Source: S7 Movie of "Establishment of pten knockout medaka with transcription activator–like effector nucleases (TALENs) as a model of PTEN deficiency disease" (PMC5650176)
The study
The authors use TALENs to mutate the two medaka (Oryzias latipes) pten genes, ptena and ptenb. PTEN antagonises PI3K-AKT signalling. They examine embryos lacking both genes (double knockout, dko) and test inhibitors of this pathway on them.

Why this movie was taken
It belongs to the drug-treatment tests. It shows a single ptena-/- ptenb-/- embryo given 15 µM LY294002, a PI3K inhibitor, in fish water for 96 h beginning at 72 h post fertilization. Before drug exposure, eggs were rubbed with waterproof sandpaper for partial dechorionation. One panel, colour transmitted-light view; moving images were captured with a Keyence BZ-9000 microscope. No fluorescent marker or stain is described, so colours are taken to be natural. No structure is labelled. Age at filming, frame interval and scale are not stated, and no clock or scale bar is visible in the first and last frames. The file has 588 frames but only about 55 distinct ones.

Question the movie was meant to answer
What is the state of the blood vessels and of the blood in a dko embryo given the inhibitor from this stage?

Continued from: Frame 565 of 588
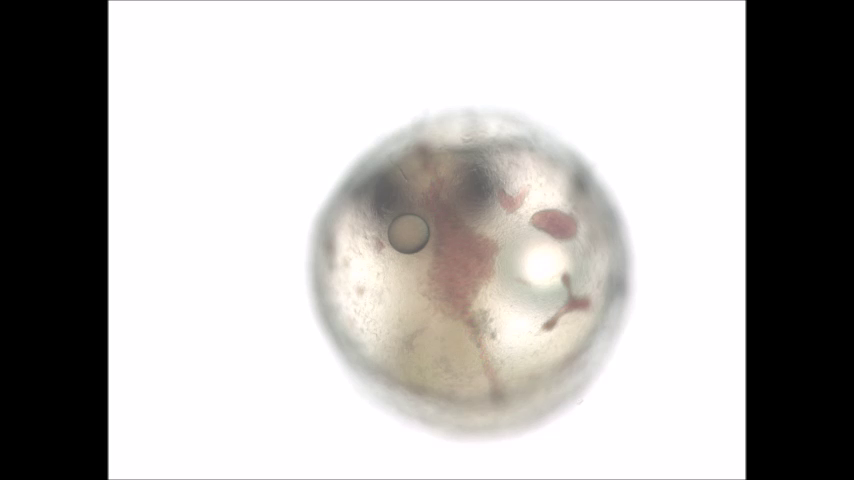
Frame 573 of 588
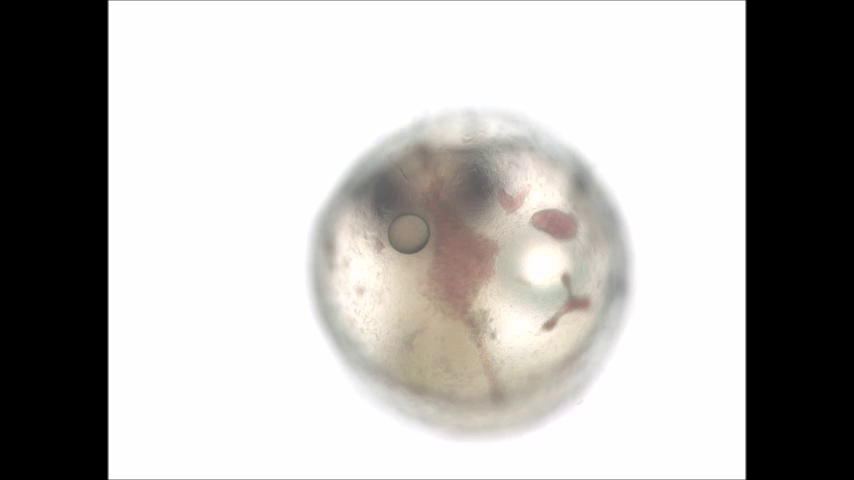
The blood shows no new movement at this step, because the same moment is still on view. The slightly narrower patch between the eyes and the finer grain of the mass come with a small refresh of that image, so neither reports blood leaving the heart or cells shifting.

The presumed median yolk vein therefore remains the thin, unevenly tinted line just seen, joining the broad mass at one end and pink at the other. The isolated patches and branched pool are unchanged, but this step cannot add to the evidence that they are cut off from the midline flow.

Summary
A circulating embryo needs a pumping heart, loose red cells and continuous vessels. PTEN limits PI3K-AKT signalling, and LY294002 lowers PI3K activity in this double mutant, which lacks PTEN. The embryo has made haemoglobin-containing blood, but its distribution is uneven. At frame 1 a broad mass runs from between the eyes onto the yolk and narrows into a probable median yolk vein, while separate patches and a three-armed pool lie to the side.

No time scale is given, and the file holds only about 24 separate moments, each repeated for about 24 frames. From frame 30 each new moment shows a different grain in the mass and a different speck pattern in the thin vein. The side pools keep theirs through frame 573. The vein's haemoglobin content varies by only about a tenth either way, slightly higher near frames 249 and 301 and lower near 541, so it never empties. Tint-staggered specks, clear at frames 31, 61, 321, 395 and 421, indicate cells travelling toward the mass and so toward the heart. They are unclear near 249 and weak after 541. Blood between the eyes also changes pattern, but its redness varies no more than that of the static eyes, so no filling or beat was resolved.

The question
The movie answers this partly. Blood is present and, in the midline, loose and flowing: the vein and mass rearrange well beyond compression noise, while the pools do not. Direction toward the heart is well supported, because the same tint stagger runs in opposite senses in the presumed artery and vein of the wild-type tail filmed for this study. Speed and heartbeat remain unknown. The yolk vessels look incomplete, with isolated patches and a branched pool lacking visible connections or movement, and an abnormally broad midline mass. Trapped blood is the best reading, though leaked or clotted blood is possible in the pools. The state is therefore partial circulation with persistent vascular defects.

For comparison, the study's untreated dko movie shows pale heart chambers that move without visible red blood, a dark red deposit on the yolk and no clear red-cell stream. A dko embryo treated from 48 h shows a moving channel along the yolk. The embryo here thus has more visible circulation than the untreated one, but one embryo of each kind, of unstated age, cannot show that LY294002 caused the difference.

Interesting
1. The branched pool keeps three blunt arms in every view. It may be a vessel junction that lost, or never made, its connections. I am moderately confident that the blood is confined, but not how. In zebrafish lacking both pten genes, vessels overgrow and LY294002 from about 70 h suppresses this (PMC3759335), so disconnected pools would be a different outcome of the same pathway. An endothelial reporter with tracer injected into the circulation would separate a closed vessel from a leak, and earlier imaging would separate regression from failed fusion.

2. The broad midline mass reshuffles its grain within fixed margins, and a very fine line seems to join its lower margin opposite the pools. The mass could be a dilated venous channel with poor outflow, from a weak heart or a narrow inlet, collecting flow that would normally be shared with other yolk veins. My confidence is high for loose cells and low for the cause. High-speed imaging with endothelial, heart and red-cell reporters would measure wall, stroke and flow.

3. The tint stagger in the thin vein is clear in most moments but ambiguous in some, as at frame 249. This could reflect pulsed flow that slows within each heartbeat, or uneven spacing of cells. My confidence is low. Uncompressed high-speed tracking of labelled red cells, timed against the heartbeat, would distinguish these and give the speed.

